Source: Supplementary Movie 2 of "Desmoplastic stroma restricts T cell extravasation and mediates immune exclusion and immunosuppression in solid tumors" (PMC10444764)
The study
The authors treat mice bearing pancreatic tumours with CAR T cells aimed either at fibroblast activation protein (FAP) on stromal cells or at mesothelin (Meso) on tumour cells, or with control T cells (MigR, empty vector), and compare how the T cells behave inside tumours.

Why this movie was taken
It shows the Meso-CAR T cells in a stroma-rich region, 7 days after injection into the mouse. The tumour (mouse 4662 cells grown under the skin) was removed, cut into 500 µm live slices and imaged by two-photon microscopy at 37 °C. Green: GFP+ CAR T cells. Magenta: stromal cells labelled with anti-CD90.2. Cyan: mCerulean+ tumour cells. Grey/white: second harmonic signal from fibrillar collagen (no label). Movies were made as maximum projections of z-stacks 70–90 µm deep (5 µm steps). 14 frames; no clock is printed and the frame interval of this file is not clearly stated. Scale bar 100 µm.

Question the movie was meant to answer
Where are the Meso-CAR T cells in this region, do they move, and do they contact stromal cells, collagen fibres or tumour cells?

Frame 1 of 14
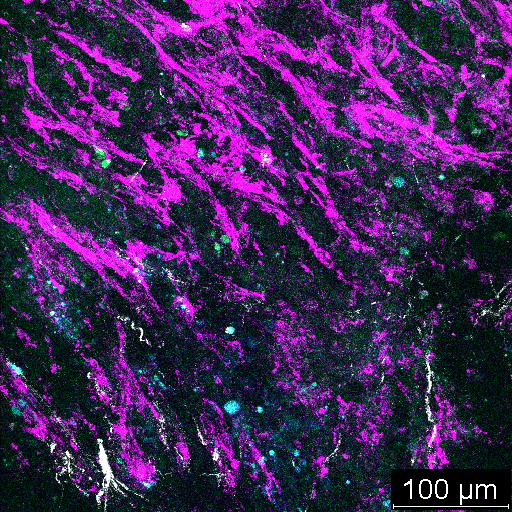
Meso-CAR T cells can kill only what they touch, so to engage their target they must travel from vessels through the stroma to mesothelin-bearing tumour cells. In pancreatic tumours, fibroblasts build and align a collagen-rich matrix. In lung and ovarian carcinomas, the density and orientation of such fibres control where T cells sit and how they move in the stroma (PMC4600956), although a study of human pancreatic tumours found no link between collagen organisation and T-cell density (PMC8344977). A CAR against mesothelin gives T cells no direct means of removing fibroblasts. The movie probes whether, a week after transfer, these cells are crossing this barrier or are held within it.

Here the stroma dominates: CD90.2+ cells form long, roughly parallel strands, while second harmonic signal shows wavy collagen fibres and one thick bundle where the strands are sparser. Tumour cells are few, mostly scattered, rounded mCerulean+ bodies, some small enough to be fragments. Only a handful of GFP+ T cells are present, singly or in small groups beside or between stromal strands, with two more compact bodies near thin collagen fibres. Most are rounded, but the cell among the dense strands is about twice as long as wide and one of a touching pair tapers along its strand, so not all have the shape of a resting cell. Shape alone cannot establish motility, and in a projection this deep, overlap does not prove contact.

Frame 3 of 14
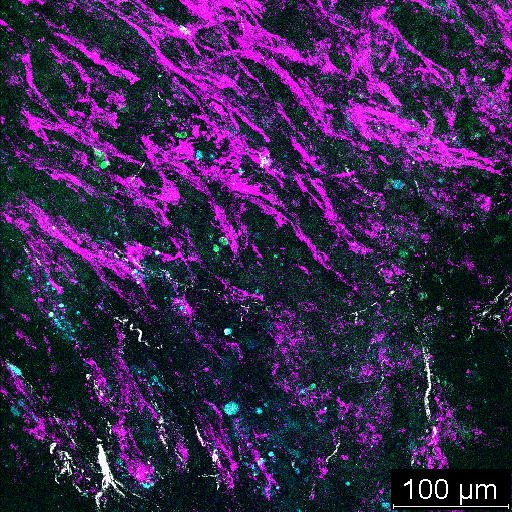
The Meso-CAR T cells are holding their positions within the stroma. The touching pair beside a CD90.2+ strand, the cell near the tumour bodies among the dense strands, and the two cells at a strand's end all keep the same neighbours over three frames. Their shifts of about 2 µm match those of the stroma, so the slice is drifting rather than the T cells crawling. The tapered member of the touching pair and the elongated cell keep their shape without advancing, so polarity is not being turned into travel. Without a known frame interval, no speed can be given.

Antigen engagement can arrest T cells, but most of these have no obvious mCerulean+ partner, so confinement or adhesion in the matrix is probably a better explanation; exhaustion or poor viability remains possible. The CD90.2 signal along the strands has already weakened by about a tenth while their layout stays intact. Bleaching of the antibody label explains this better than stromal loss, and the control T-cell movie fades in the same way. Some strand outlines and the two GFP+ bodies near thin fibres also change visibility, which fits a small shift in depth.

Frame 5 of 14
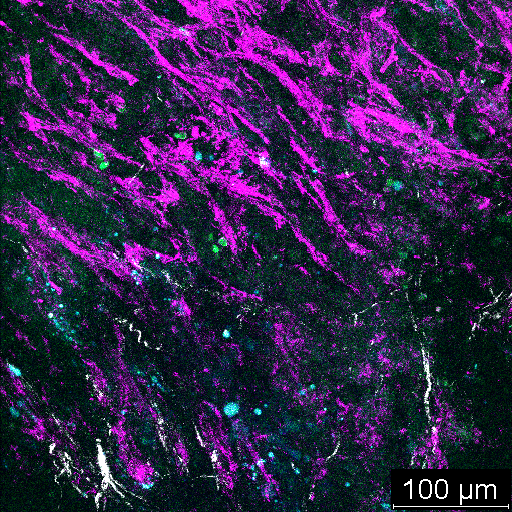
The Meso-CAR T cells remain parked in the stroma. The touching pair and the cell among the dense strands keep their neighbours and shapes, with no net displacement beyond the small drift of the tissue. The two cells at the strand's end also stay put. The fainter GFP+ patch beside them has been there since the first frame; it weakened briefly and is now as clear as before, so it is probably a third, deeper or dimmer T cell rather than a new protrusion.

The clearest candidate for target engagement lies below the thick stromal band, where a GFP+ cell abuts a rounded mCerulean+ tumour cell. The T cell was already faintly there at the start, so it has become easier to see rather than arrived. A stable synapse could hold it in place, but a chance neighbour at another depth would look the same. The tumour cell neither blebs nor loses its reporter, so there is no sign of killing yet.

The round GFP+ body near the thin collagen fibres fades at the same time, without moving, while some collagen fibres become more visible. T cells brightening in one place and fading in another, all in fixed positions, fit a continuing depth shift, not arrivals, departures or new matrix.

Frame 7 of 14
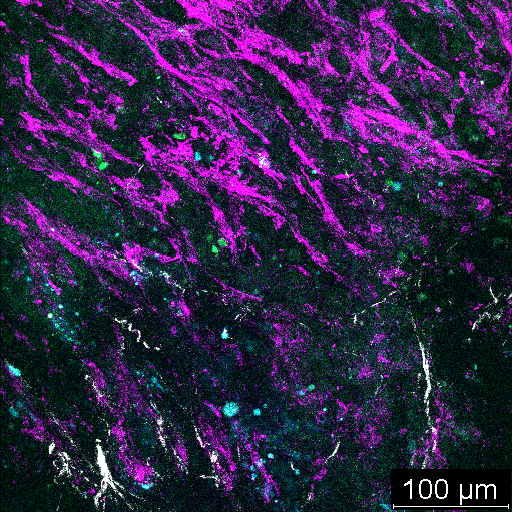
The Meso-CAR T cells remain arrested, and the lasting GFP+/mCerulean+ pair below the thick stromal band is still the only convincing candidate for target engagement. The two cells stay side by side, which fits a stable synapse but equally two immobile neighbours. The tumour cell keeps its rounded outline and reporter, so there is still no sign of killing. Contact also cannot explain the wider arrest: the touching pair beside its strand and the cell among the dense strands are just as still without such a clear partner.

The faint GFP+ patch beside the two cells at the strand's end persists in the same place, which supports a third T cell. Collagen fibres and CD90.2+ strands keep their layout apart from slight drift, although the strand label has now lost about a quarter of its signal. Steady fading with the architecture intact again points to bleaching, so the T cells are neither travelling along this scaffold nor visibly reshaping it.

An isolated mCerulean+ body in the sparser region now carries a small projection, lengthening to about 9 µm from about 7 µm. No GFP+ cell touches it, so this is more likely blebbing or deformation of a detached or dying tumour cell than an attack. Local confinement or adhesion remains plausible for the T cells, but poor fitness is not excluded.

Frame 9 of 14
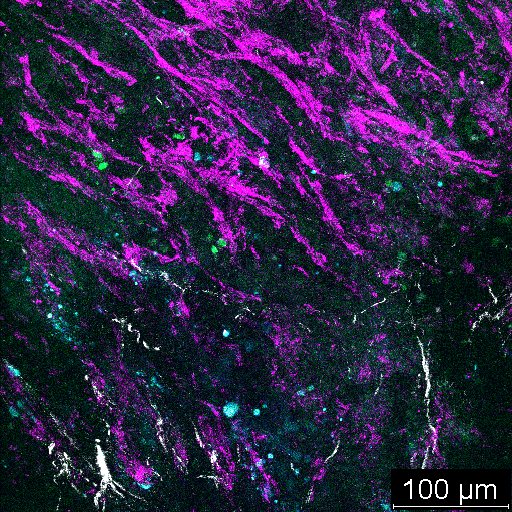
The Meso-CAR T cells are still not migrating. The touching pair beside its strand, the cell among the dense strands and the group at the strand's end keep their positions relative to the CD90.2+ scaffold. Because this stillness spans several consecutive frames, a brief pause between bouts of crawling becomes less likely, though the unknown frame interval limits that inference.

Below the thick stromal band, the GFP+ cell still abuts or overlaps its mCerulean+ neighbour, which remains rounded with its reporter intact. The pairing is stable, but has produced no visible killing. Further from the band, the GFP+ body near the thin collagen fibres is still dim. It was a clear, compact cell when the movie opened and has stayed in the same place, so it has probably moved partly out of the sampled depth rather than died or left; it does not advance along the fibres.

The isolated mCerulean+ body draws in most of its small projection and shortens to about 6 µm, with no GFP+ cell beside it. A projection that forms and is lost within a few frames fits blebbing or rounding of an already detached or dying tumour cell, though a slight depth shift could contribute; CAR T-cell attack is not supported.

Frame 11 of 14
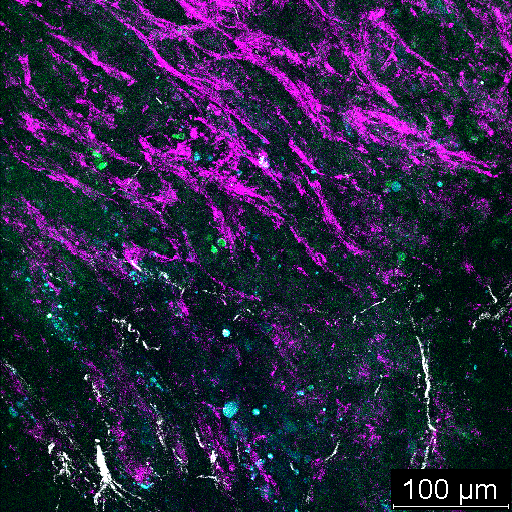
The Meso-CAR T cells remain arrested. The touching pair, the cell among the dense strands and the group at the strand's end keep their places relative to the CD90.2+ scaffold, which itself has almost stopped drifting.

Below the thick stromal band, the GFP+ partner of the rounded mCerulean+ tumour cell looks somewhat dimmer in this frame, but it is still distinct on the same side and was bright one frame earlier. A similar one-frame dip occurred before without the cell leaving, so this is ordinary fluctuation rather than detachment or T-cell deterioration. The tumour cell keeps its outline and reporter, so even this long-lasting pairing has yielded no visible killing.

Meanwhile the cell near the thin collagen fibres brightens again to nearly its opening level, as a compact, round body in its original place. Its fading and return support a T cell passing partly out of the sampled depth and back. It is stationary beside collagen, so proximity to fibres is not promoting visible migration here; whether it is confined, adherent or simply unfit remains unresolved.

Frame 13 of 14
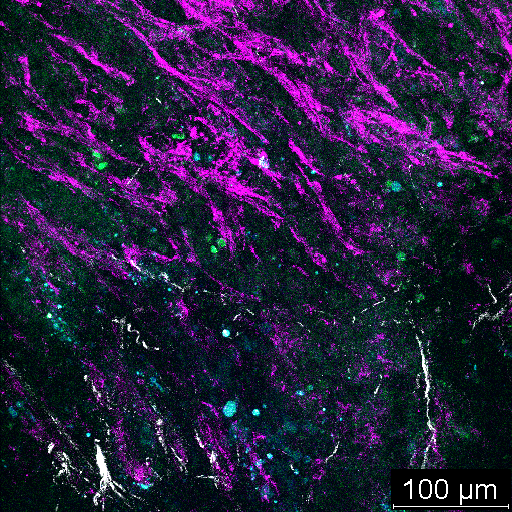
The Meso-CAR T cells remain arrested almost to the end of the movie. The touching pair, the cell among the dense strands and the group at the strand's end keep their neighbours. The cell among the strands, elongated from the start, now measures about 12.5 µm against 10.5–11.5 µm earlier. It gains no ground, so this is at most slight local stretching, perhaps probing within a tight gap, and is close to the limit of what can be resolved.

Below the thick stromal band, the GFP+ partner of the mCerulean+ tumour cell is at its usual brightness on the same side, so the pairing continues. Nearby, a thin collagen fibre and the second small GFP+ body beside the fibres look clearer. Both were visible at the start, so this is neither new matrix nor an arriving cell; a change in sampled depth and a cleaner background in this frame explain it.

The tumour cell still keeps its reporter and shows no blebbing. Stable proximity has therefore not led to visible killing, and most T cells are held in stroma without a clear tumour-cell partner. Why they are held remains unresolved.

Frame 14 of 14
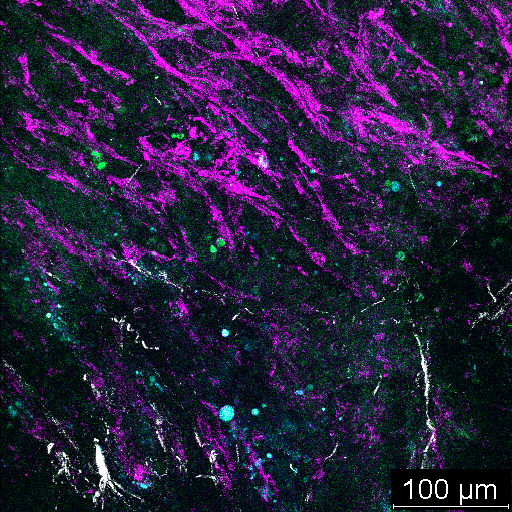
The Meso-CAR T cells end the movie as they began, held in the stroma without net migration. The touching pair, the cell among the dense CD90.2+ strands and the two cells at the strand's end keep their neighbours, each ending within about 2 µm of its starting place once slice drift is allowed for. The fainter patch beside those two is weak in this frame, but it dipped equally early on and came back in the same spot, so a third T cell remains the better reading.

Below the thick stromal band, the GFP+ cell still sits beside its mCerulean+ partner, which is round and keeps its reporter. The pairing fits a stable contact, but the movie shows no killing. The CD90.2+ strands keep their layout, although their label has lost about two fifths of its signal since the start, most likely by bleaching.

The largest mCerulean+ body, in the sparser region, shifts nearly 5 µm in this single step and changes from oval to round, while its small neighbour moves about 1 µm. Movement of the whole slice cannot explain this. With no GFP+ cell beside it, sudden release or relaxation of a loosely attached cell is likelier than CAR T-cell attack.

Overall, stromal retention with little tumour contact is clear; whether matrix confinement, adhesion or poor T-cell fitness causes it is not.

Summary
Meso-CAR T cells must touch mesothelin-bearing tumour cells to kill them, so their effect depends on crossing the stroma. Here, the few visible GFP+ cells stay among or beside CD90.2+ strands without net migration from frame 1 to frame 14. Their shifts of about 4–5 µm match the drift of the stroma, leaving about 2 µm or less once that is removed. Most are rounded; the cell among the dense strands is elongated throughout and lengthens only slightly by frames 12–14. One GFP+ cell lies against a rounded mCerulean+ tumour cell, faintly at frame 1 and clearly from frame 4, with only brief dips in brightness (frames 6 and 11). The tumour cell keeps its outline and reporter, with no visible killing. The CD90.2 label fades by about two fifths while the strands keep their layout; the control T-cell movie fades as much, so this is most likely bleaching, not stromal loss. Matrix confinement, adhesion, exhaustion and poor viability could each explain the arrest. No real times can be given, because the frame interval is unknown.

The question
The movie answers it partly. Location and motility are clear: the Meso-CAR T cells sit mainly in stroma and do not migrate (compare frames 1, 5, 9 and 14), although excursions between frames could be missed and no speed can be calculated. The bright cells of the companion control (MigR) stroma movie are about equally still, so stillness is not shown to be special to the Meso-CAR, whereas some T cells in a FAP-CAR day-4 movie shift by more than 8 µm and change shape. The files may differ in frame interval, so this is a qualitative comparison. Contact is less certain. Several cells lie against CD90.2+ strands throughout, and two rounded cells lie near thin collagen fibres from frame 1, fading and returning in place, but projection through 70–90 µm can overlay cells at different depths. Only one lasting tumour-cell pairing is convincing (frames 4–14), and most T cells lack such a partner. The movie does not show why they are held.

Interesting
T cells occur in close groups, a touching pair beside one strand and two cells with a probable third at another strand's end, throughout. They could be daughters of a recent division held together, or cells sharing a niche. The grouping is clear, its origin a guess; proliferation dyes or clonal barcodes would test it.

Bright collagen signal is strongest where CD90.2+ strands are sparser, while the T cells among dense strands have little visible fibrillar collagen around them. Stromal cells or non-fibrillar matrix might therefore hold T cells more than thick fibres do. In human pancreatic tumours, T-cell density likewise did not track collagen organisation (PMC8344977), whereas in ovarian and lung tumours collagen fibres did control T-cell movement (PMC4600956). I am moderately sure of the pattern, less of its meaning, since harmonic signal varies with fibre orientation and depth. Collagen and fibronectin staining, then integrin blockade, would test this.

Many mCerulean+ bodies are small and round without a GFP+ neighbour. One grows a projection by frame 7 and loses it by frames 9–10, and the largest shifts nearly 5 µm and rounds up between frames 13 and 14 while its neighbour moves little. They may be dying or loosened tumour cells, or debris inside phagocytes, from slicing or earlier attack. This is uncertain; death dyes, macrophage markers and control-T-cell slices would help.

